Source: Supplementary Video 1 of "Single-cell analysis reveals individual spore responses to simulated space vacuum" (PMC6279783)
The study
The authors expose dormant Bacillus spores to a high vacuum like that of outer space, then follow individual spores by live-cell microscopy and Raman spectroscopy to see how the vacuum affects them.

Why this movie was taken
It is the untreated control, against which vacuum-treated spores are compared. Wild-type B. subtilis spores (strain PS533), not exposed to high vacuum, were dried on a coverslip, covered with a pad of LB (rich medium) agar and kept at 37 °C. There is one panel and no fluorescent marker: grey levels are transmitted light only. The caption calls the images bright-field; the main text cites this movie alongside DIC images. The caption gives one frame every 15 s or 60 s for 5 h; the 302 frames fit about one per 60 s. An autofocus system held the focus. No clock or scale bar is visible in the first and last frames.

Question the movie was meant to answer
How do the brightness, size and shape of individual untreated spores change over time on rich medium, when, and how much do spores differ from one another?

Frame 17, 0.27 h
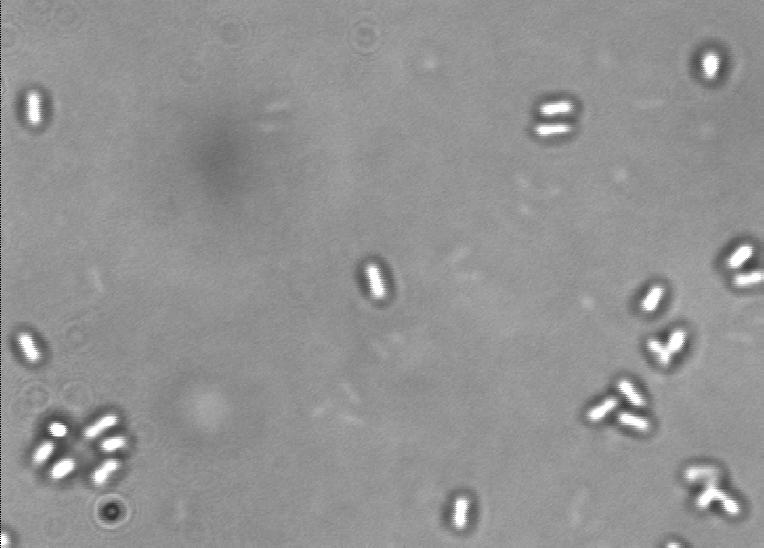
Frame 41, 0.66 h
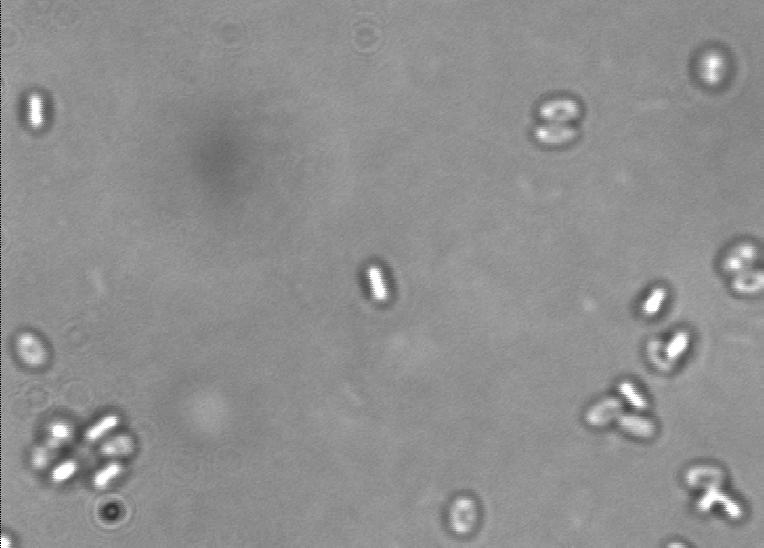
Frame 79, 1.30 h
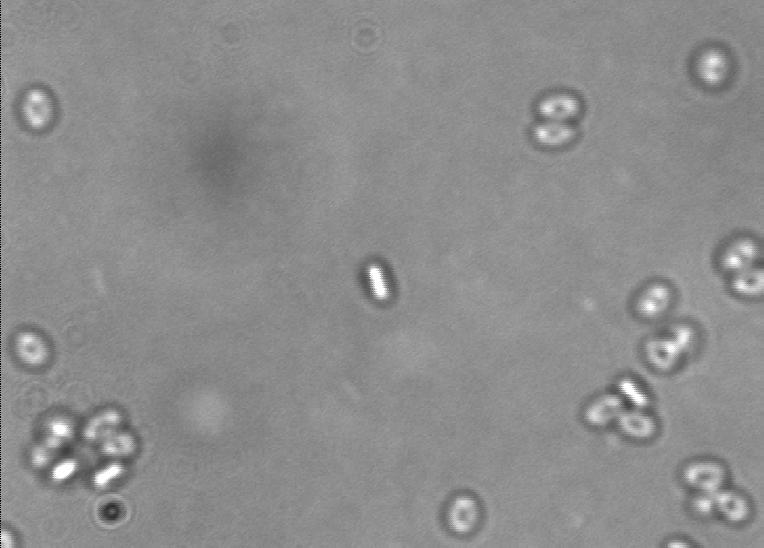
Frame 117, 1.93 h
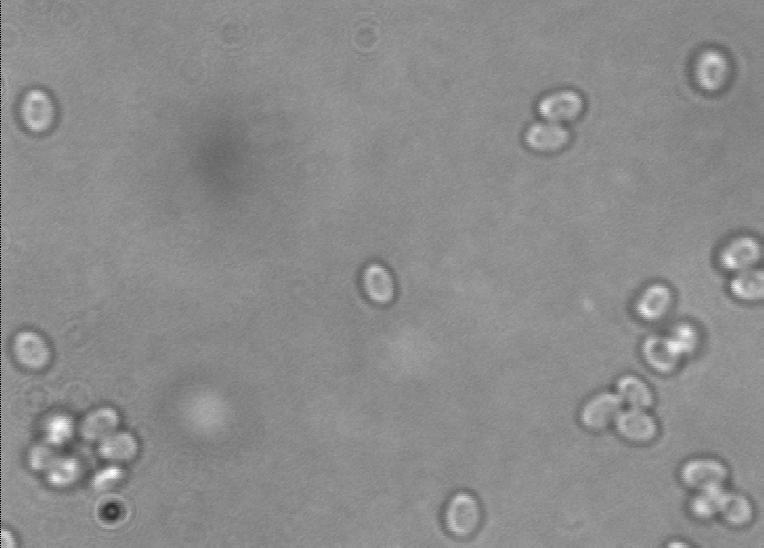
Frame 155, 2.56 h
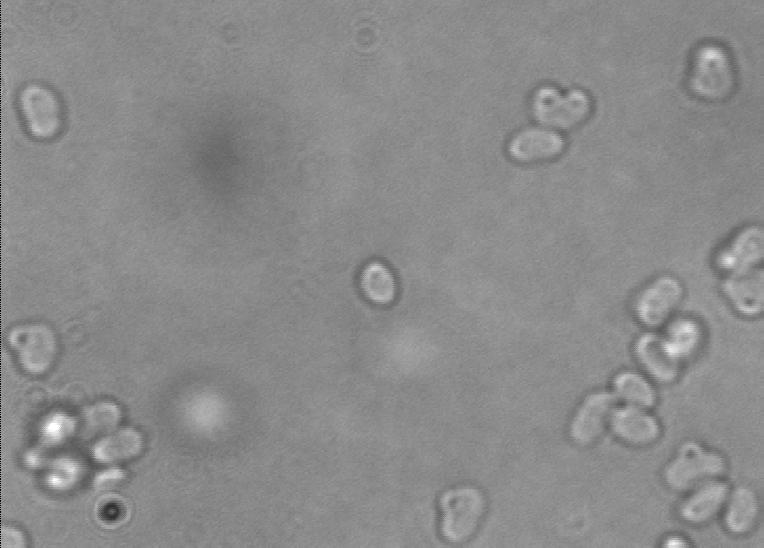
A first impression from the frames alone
Late germinators pass from dimming to coat opening faster, so early timing differences are compressed. By eye, the eight cells that dimmed by 0.8 h took about 1.9-2.1 h to open their coats, and the four later ones only about 1.5-1.7 h. If ripening took a fixed time, the germination spread should carry through unchanged. Possible causes are progress made during the lag (slow CaDPA leakage, partial hydration), medium conditioned by neighbours, or a common time-dependent cue such as warming or nutrient supply. The central spore is relatively isolated and also shows the shortening, which weakens a purely contact-based explanation.

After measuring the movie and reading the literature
Late-waking spores shed their coats sooner after dimming
In one field of untreated Bacillus spores, the 7 usable late dimmers opened their coats about 95-119 minutes after losing brightness, against 120-148 minutes for the 9 early ones, but the paper's own counts of about 500 spores show only a slight closing of the spread.

A germinating spore dims, swells and ripens inside its coat, then opens it. If ripening took a fixed time, a spore dimming an hour late should open an hour late. The first reader thought late spores partly caught up.

In this field they do, with caveats first. There is one field and one scorer, blinding was incomplete, and whole-field contrast dips at frames ~143-153, where 9 of 17 first-pass openings fell. Leaving those out, the slope can no longer be separated from 1. My first pass also judged two late cells, W and X, by elongation, which favoured the claim.

I therefore rescored with one rule, first visible coat pocket or two-lobed coat. Sixteen of 24 spores were usable. All 7 that dimmed after frame 45 opened sooner after dimming (95-119 min) than any of the 9 earlier ones (120-148 min), W by a single frame. The slope of opening on dimming is 0.46 for 16 cells and 0.53 for the 13 better-resolved ones. The isolated central spore has a lag of 95. Five of the seven late cells open after the contrast dip, so focus alone does not explain their short lags. Contour area in five outlines points the same way, significantly at one threshold of four. Dimming lasts about as many frames early and late, so the clock is probably uniform.

What this means beyond the field is doubtful. In Fig. 7a,b, about 500 untreated spores on the same medium, the gap between germination and growth quantiles is about 2.0 h for early fractions and 1.8 h for late ones. The curves do not pair spores, but they show only slight net compression and no sharp common emergence time, so I dropped my earlier reading of a gate near 150 min. Fig. 3 gives two spores with gaps of 128 and 87 min, from different treatments. Movie 2 gives two damaged spores in the same direction.

The cause is untested. Contact with neighbours is not needed. Flat brightness before dimming gives no support to hidden progress, without excluding it. Warming, conditioning and nutrient supply cannot be told apart.

The nearest work I opened, PMC3607599, gives germination and outgrowth times separately and finds no shortening of outgrowth when heat delays germination. Only the paired relation within a field is left as new; older work outside open archives may hold it. This is a real-looking but small effect, worth testing in the many-field data the authors already have.

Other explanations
1. Focus and scoring artefact (0.3 as main cause). Seen: contrast dips at frames 93-100 and ~143-153. A refocus can reveal coat pockets together. Against: I really changes shape at 151-153; late cells W, X, S, N and H open at 169-192 by the single rule, outside the dip, with lags still below all early ones. H's dimming overlaps the first focus step but is a true bright-to-grey change. Not excluded: the test without the window cells has p=0.07.
2. A sharp shared gate near 150 min (my first reading; now about 0.1). It rested partly on W and X opening near 150, which the single rule moves to 169-171; Fig. 7b growth spreads from 2.25 to 3.5 h and Fig. 4d has Telong near 125 min.
3. Mechanical release by a refocus or jolt near frame 150 (0.08): may cluster openings, does not explain short lags of later openers.
4. Progress during the lag, such as CaDPA leakage (0.12): flat brightness before dimming and 1-2 min leakage with nutrients L-valine and AGFK give no support; LB leakage and metabolism were not measured.
5. Chance or intrinsic spore differences in one small field (0.15): consistent with the weak compression in Fig. 7. Phenotypic-memory data would predict the opposite sign.
6. Frame-rate splice (<0.05): dimming durations similar early and late.
7. Noise in dimming time: a few frames against SD ~22 frames, too small.

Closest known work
Nearest opened: PMC3607599, SporeTracker, single B. subtilis spores. Same: per-spore start of germination (63 +/- 56 min) and outgrowth time (254 +/- 34 min). It finds that heat delays germination by 19 min without a significant change in outgrowth time: no compression between groups. Differs: distributions shown separately, minimal medium, endpoint first division; Table S1 with individual data not available here. What is left as new is only the within-field paired relation (slope ~0.5, 16 spores).
PMC7352945 (keyword passages): spores germinating later by ~17 min (M+ v M-) had no different burst time.
PMC5754360: fast-germinating early-formed spores grow out more often; opposite sign, no interval analysis in passages read.
PMC6279783, the source: opened, see above.
From memory, not opened: single-spore Clostridium botulinum lag-stage studies and 'ripening period' work; searches did not return them.

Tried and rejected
My 'shared gate near 150 min plus 90 min minimum' description: dropped after single-rule rescoring moved W and X and after Fig. 7b. First-pass opening scores mixed coat gap with elongation; replaced by the single rule. Threshold segmentation failed after the frame 93-100 focus step; gradient contours worked for A, B, H, J and C+D, not I or G. Area normalised to frames 102-108 rejected, as it sits in the focus dip. Movie 2 intensity traces failed at the scene jump, so those cells were read by eye. Frame-rate splice checked and rejected.

